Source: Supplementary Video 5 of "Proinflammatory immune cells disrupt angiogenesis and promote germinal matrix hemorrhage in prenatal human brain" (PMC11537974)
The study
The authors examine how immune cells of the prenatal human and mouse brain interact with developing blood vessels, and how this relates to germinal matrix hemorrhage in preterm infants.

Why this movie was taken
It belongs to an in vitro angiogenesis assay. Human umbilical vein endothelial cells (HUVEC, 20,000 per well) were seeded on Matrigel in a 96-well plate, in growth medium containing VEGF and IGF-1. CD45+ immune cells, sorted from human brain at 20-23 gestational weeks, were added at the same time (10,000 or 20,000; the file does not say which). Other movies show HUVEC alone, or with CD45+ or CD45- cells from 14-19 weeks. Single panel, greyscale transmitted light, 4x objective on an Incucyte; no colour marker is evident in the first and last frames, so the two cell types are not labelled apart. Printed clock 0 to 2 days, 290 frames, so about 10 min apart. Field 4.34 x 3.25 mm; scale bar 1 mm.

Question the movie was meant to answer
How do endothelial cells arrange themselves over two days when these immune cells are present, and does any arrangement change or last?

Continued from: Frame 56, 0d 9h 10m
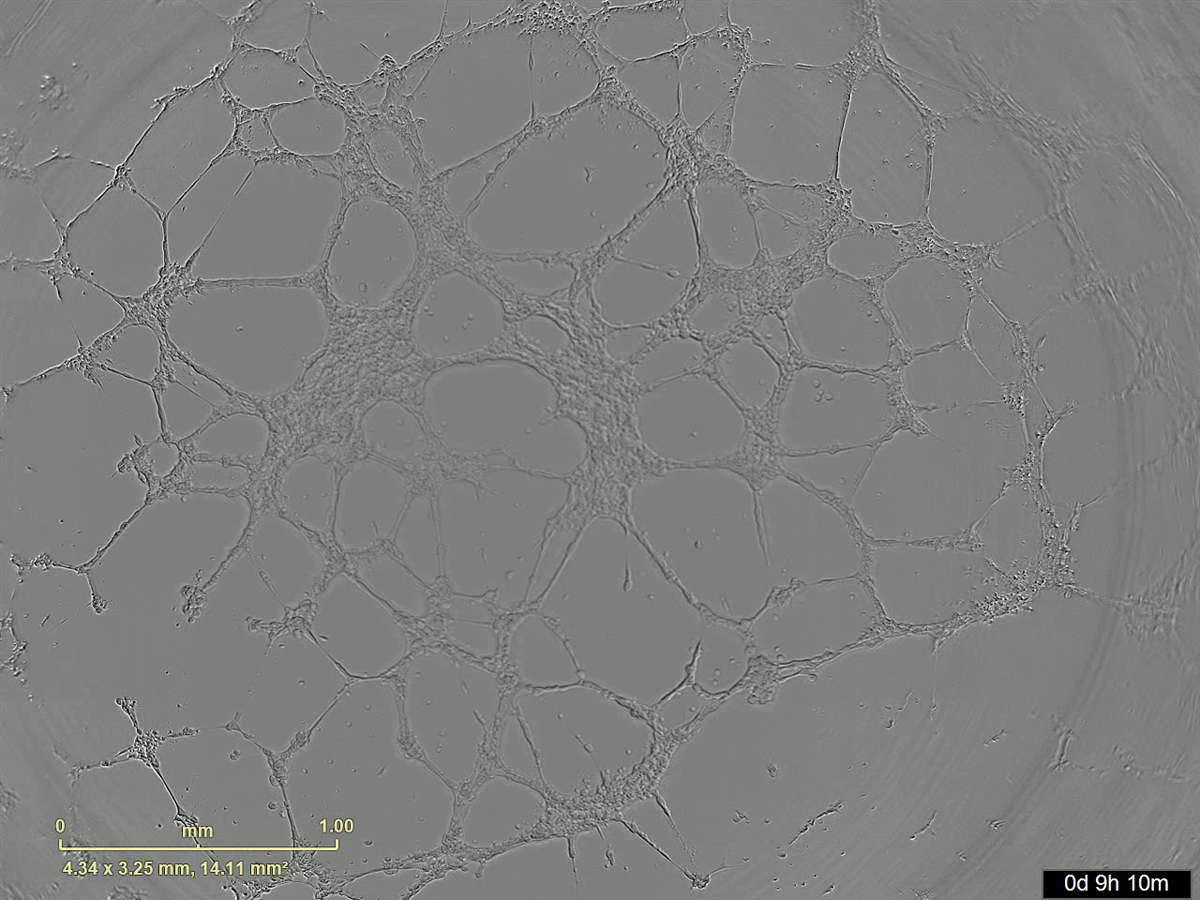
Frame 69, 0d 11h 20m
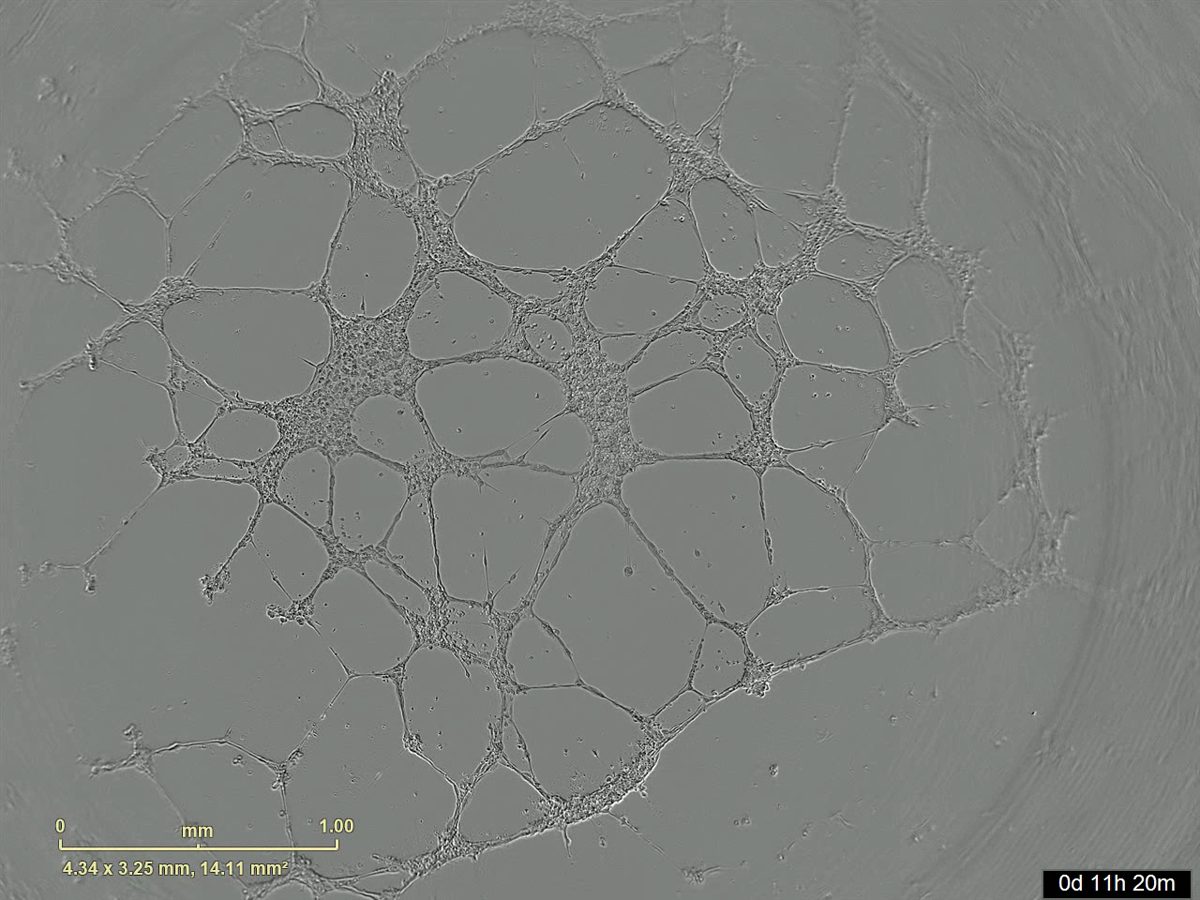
The endothelial network keeps its central framework while its poorly anchored left and lower-left edge contracts and fails. The central sheets and the large meshes around them keep their arrangement over two hours, but several peripheral nodes and blunt stumps on the left shift roughly 0.05-0.1 mm toward the centre, shortening or narrowing loops as they go. The near balance of tension I proposed therefore fits the core, not this edge, where cells have few outward contacts to resist the pull.

Two strands that share a junction at the lower left fail almost together. The one joining the outer cluster to the network is still a line at 11h 0m, but by 11h 20m is a row of beads with gaps. The one running up to a blunt clump, continuous at 11h 0m, thins and parts by 11h 20m, opening its mesh to the bare gel. Their cells probably retracted or broke apart under load; local death is also possible. In the upper centre, two converging strands now share more of their length, shrinking the triangle between them, probably as cell contacts zip together.

Small round bodies are clearer in central meshes, largely because focus improved, so immune cell accumulation cannot be inferred.

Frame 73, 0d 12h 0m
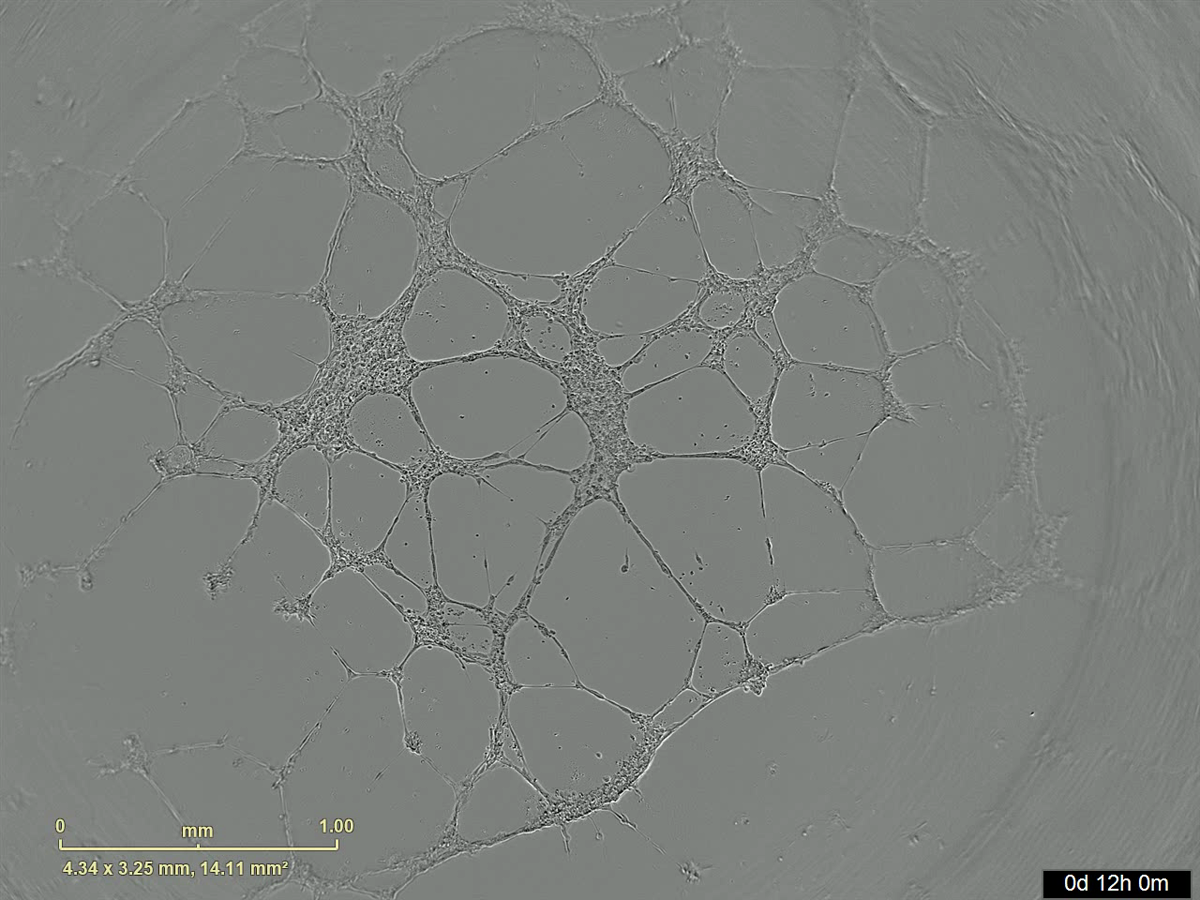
The endothelial network keeps its framework over these forty minutes while one weak outer link continues to fail. The central sheets, major nodes and large meshes hold their places, so tension there still looks near balance. In the bridge below the central mesh, two strands still run side by side; their cleaner outline is mostly better focus, so no merging can be claimed yet.

At the lower left, the beaded link now has a clear gap beside its former junction, while the distal strand persists with its cluster. This fits cells parting at a weak point rather than the whole link dying, although local death remains possible.

In the large lower-central mesh, the solitary cell that has hung from the cord above since about 4h shows a short neck along its old thread, roughly 0.05-0.08 mm long. This is not a newly extended process: the cell once spread several processes, rounded up between about 8h and 11h, and has drawn nearer the cord with the rest of the margin. It is therefore more probably an endothelial cell left behind as a weak strand was lost than a microglia-like immune cell, though without labels neither can be excluded.

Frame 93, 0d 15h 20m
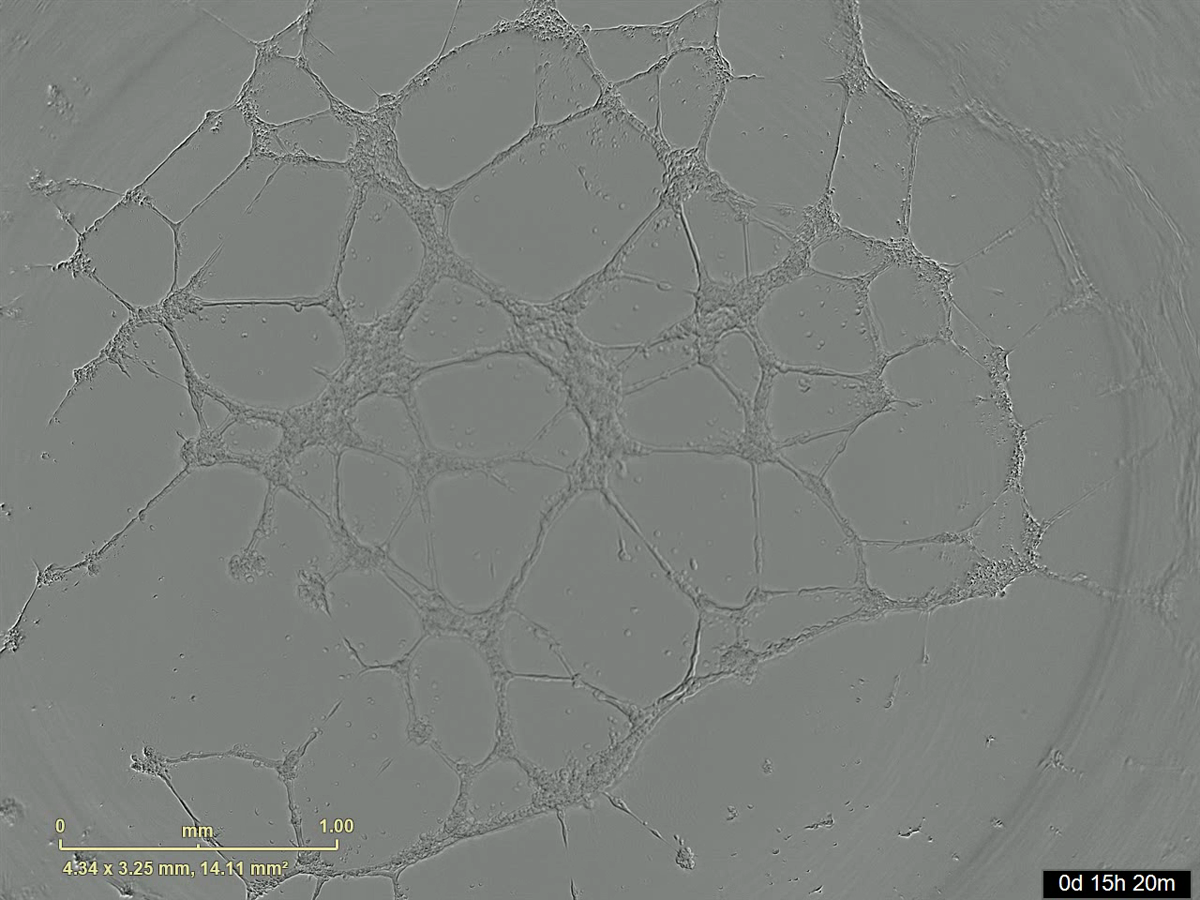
The endothelial core is now condensing by closing its smallest meshes, while most large openings survive. At the upper end of the right central sheet, two small openings have largely filled as their walls joined into one broad band, and a small ring to the upper right has become a compact node. The centre is softly focused at 15h 20m, which blurs the timing. In the bridge below the central mesh, the two side-by-side strands merge by 13h 30m. At the lower node, short parallel strands and projecting tips are absorbed into a thicker cord, mostly by 13h 40m. Probably, walls lying this close meet, make new cell junctions and zip together under traction.

The near balance I described therefore applies to the major cords, not the whole core.

At the lower-left edge, two blunt clumps move roughly 0.1 mm inward, consistent with unopposed pull. Conversely, weak links can recover: right of the lower centre, the strand that was joined to the node below it only by a fine thread fills in along its length and meets that node by 15h 0m.

The solitary hanging cell keeps its thread and has moved only about 0.05 mm, leaving its identity and influence unknown.

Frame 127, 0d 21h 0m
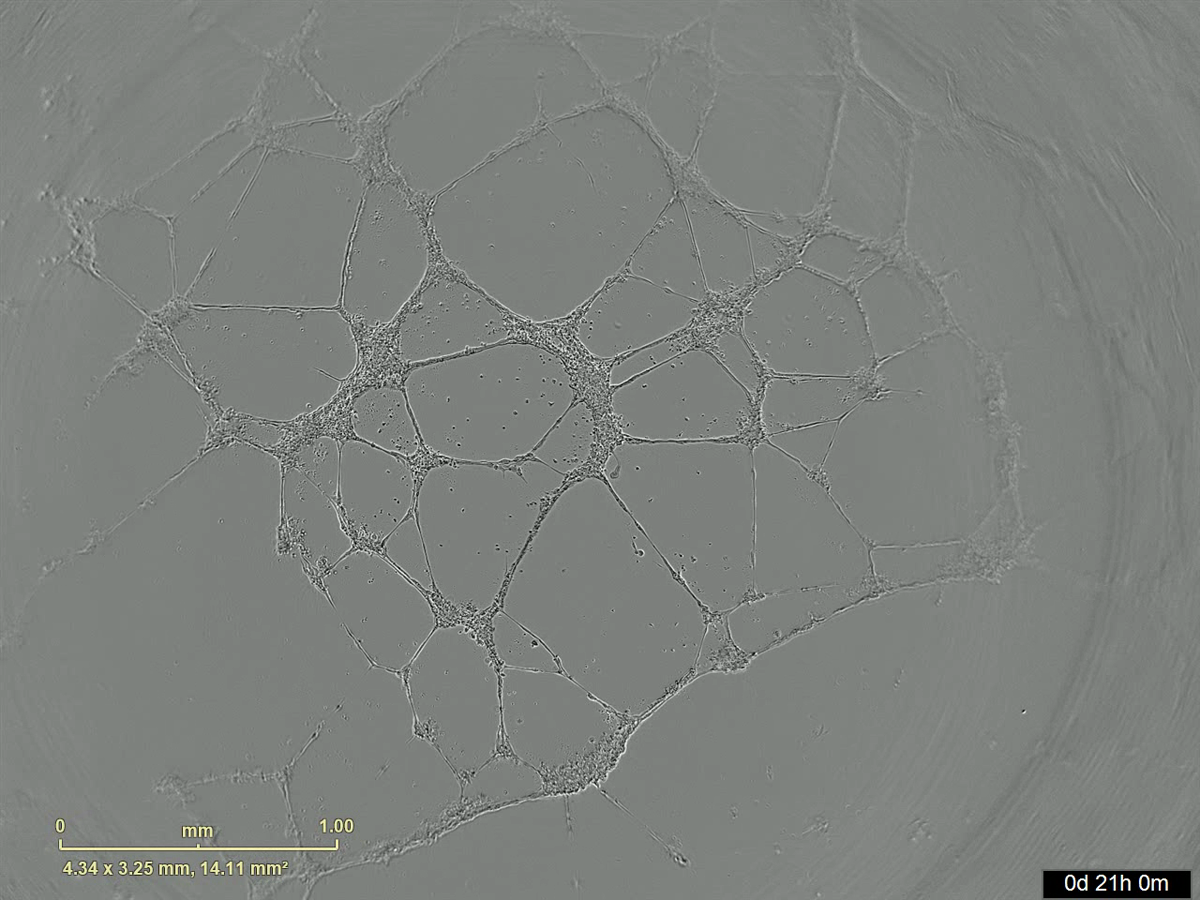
The endothelial network is still largely intact at 21 hours: cells reinforce and reconnect it in places while condensing the core. The largest meshes persist. At the right edge, two thin links between the upper border node and the outer cell band draw together and become one substantial cord by about 20h. Near the top, two tips facing each other across a gap at 15h 20m lengthen until they meet, restoring by 20h a bridge that had spanned there at 9-10h, so recovery is not confined to the lower centre. Probably, protrusions find neighbours, form junctions, and tension recruits more cells along the link.

Left of centre, a node moves about 0.1 mm inward as its small mesh closes. Below it, a dangling clump swings inward beside another blunt clump, and they now appear joined. Edge contraction can therefore bring free ends together, not only destroy loops, as I had emphasised.

The faded periphery at 21h is defocus, not collapse. Round bodies in the central meshes are slightly more numerous than at 15h even in matched focus, but immune cells, shed cells and dying cells look alike, so neither immune accumulation nor immune-driven persistence follows.

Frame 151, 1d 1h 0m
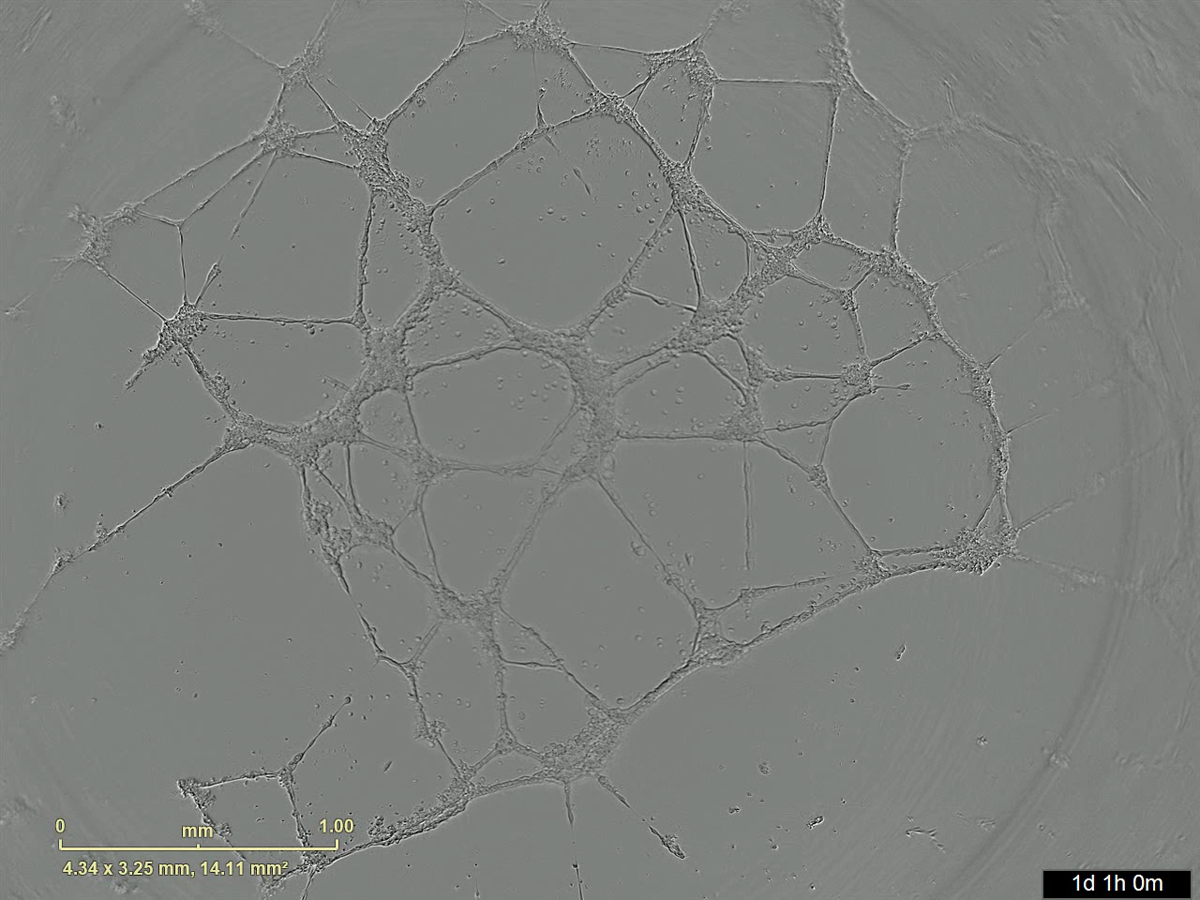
At one day the endothelial network has not collapsed: its large meshes and main cords survive while cells keep condensing its smallest loops. Left of and below the centre, a blunt clump moves gradually inward by about 0.1 mm toward the neighbouring node, narrowing the loops between them to slits. The lower border also tightens inward, and the small mesh near its right-hand node flattens. Probably, actomyosin traction continues to bring nearby walls together, whereas larger openings have cords in fuller tension balance.

The right border cord hardly moves once in comparable focus. Thin strands run outward from it across the bare gel and persist from 21h 40m. These could be slender endothelial links or strained gel fibres; either might anchor that side, unlike the contracting left. My earlier picture of edges lacking outward contacts therefore does not fit the right.

The paler centre is defocus. Persistence to one day is compatible with immune support, but without the HUVEC-alone comparison it cannot show it.

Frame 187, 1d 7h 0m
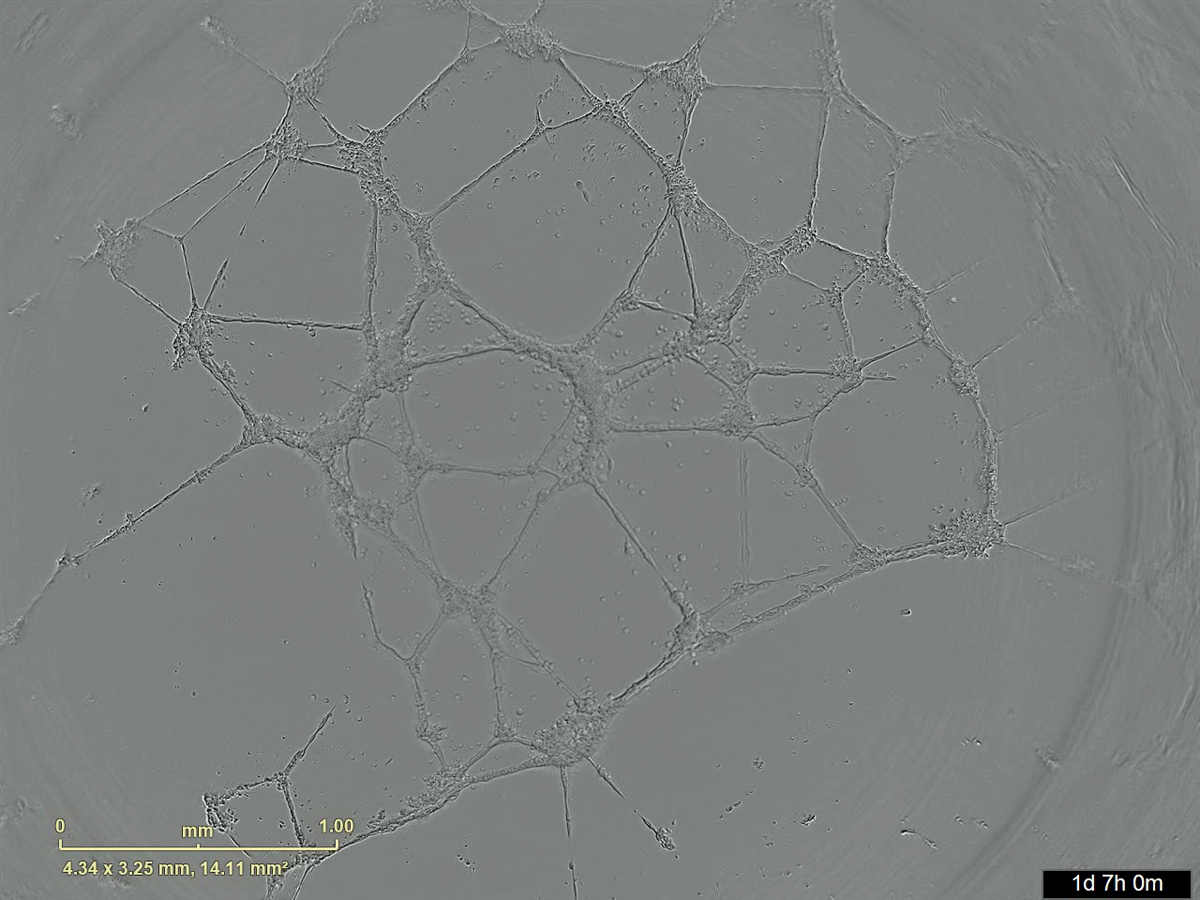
The endothelial network endures past 31 hours, but its cells are tightening it by closing slits and reeling in loose ends. Nearly all large meshes survive. At the lower right, the flattened mesh beside the border node narrows to a slit by about 1d 3h and is almost one cord by 1d 7h, while a small triangle beside the corner cluster also closes. Below the left of the centre, the narrowed loops fold into one thick cord, while a dangling clump at the left edge is absorbed into its node. Probably, actomyosin traction brings neighbouring walls within reach and new junctions hold them.

Left-edge nodes shift inward by up to 0.1 mm, and the right border by roughly 0.04 mm although its thin outward strands persist. Those strands, if anchors, therefore slow contraction rather than prevent it, correcting my contrast between the edges. Below the right centre, the strand that refilled on day one still joins the node beneath it.

Round bodies in the central meshes become more numerous in matched focus. The solitary hanging cell has almost lost its thread. Immune, shed and dying cells cannot be told apart, so immune influence is unresolved.

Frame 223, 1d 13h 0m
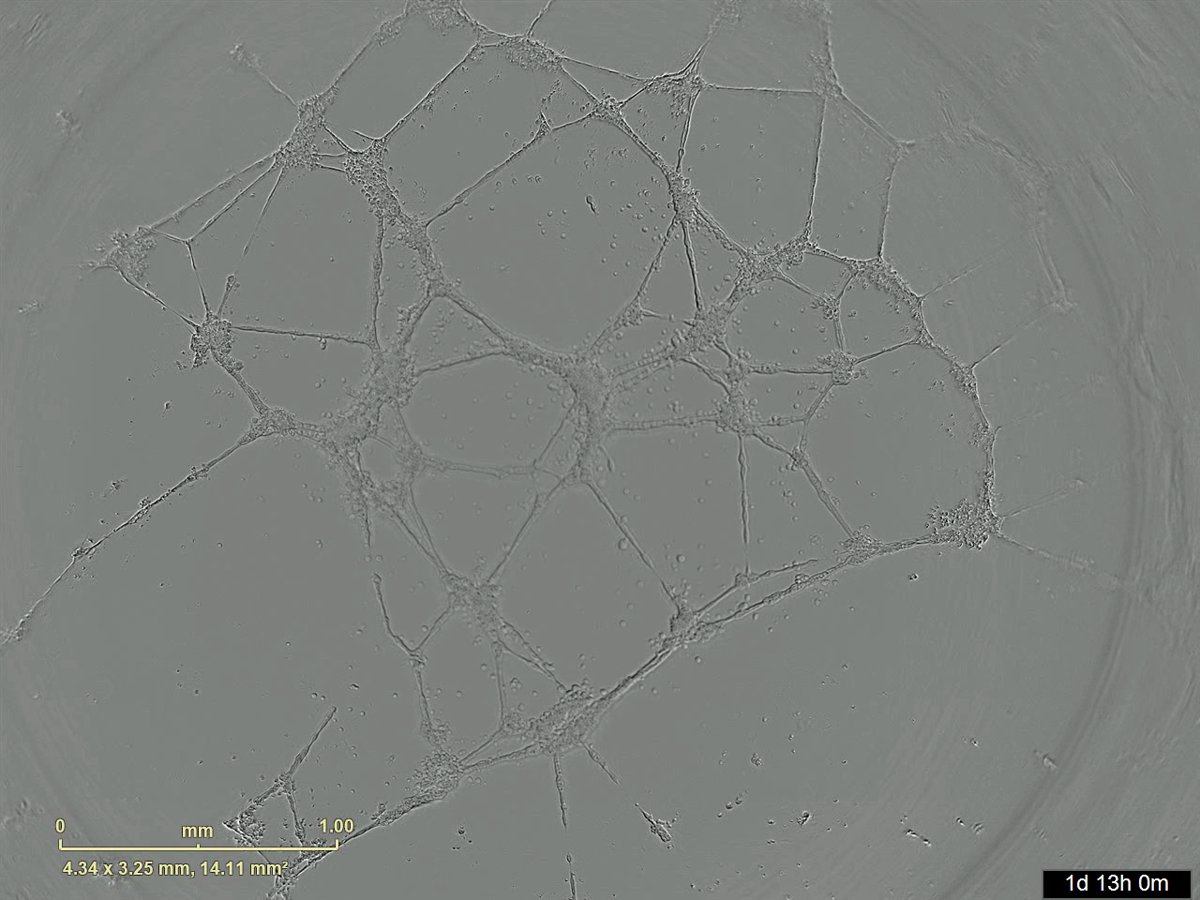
The endothelial network remains connected at 37 hours, but its cells keep drawing the lower and left margins inward instead of breaking up the core. The lower-left cluster moves about 0.1 mm toward its neighbours, squeezing its mesh, while left-edge nodes shift by roughly 0.05-0.1 mm. Along the lower border, the broad clump below the centre flattens into a thicker cord as the slit beside it narrows, probably because tension aligns its cells. The right corner cluster moves less and keeps its outward strands, so contraction remains uneven.

Short free tips, such as one beside the right-centre node, are taken back. The hanging strand below the right centre stays joined to the node beneath it, but toward 1d 13h its lower end thins again to a fine thread, so cells are probably withdrawing upward along it.

A small body on the bare gel below the right border creeps steadily inward by about 0.13 mm, roughly 0.02 mm per hour and further than the adjacent cord. It could be a migrating cell, possibly immune, or be carried by strained gel, so immune influence remains unresolved.

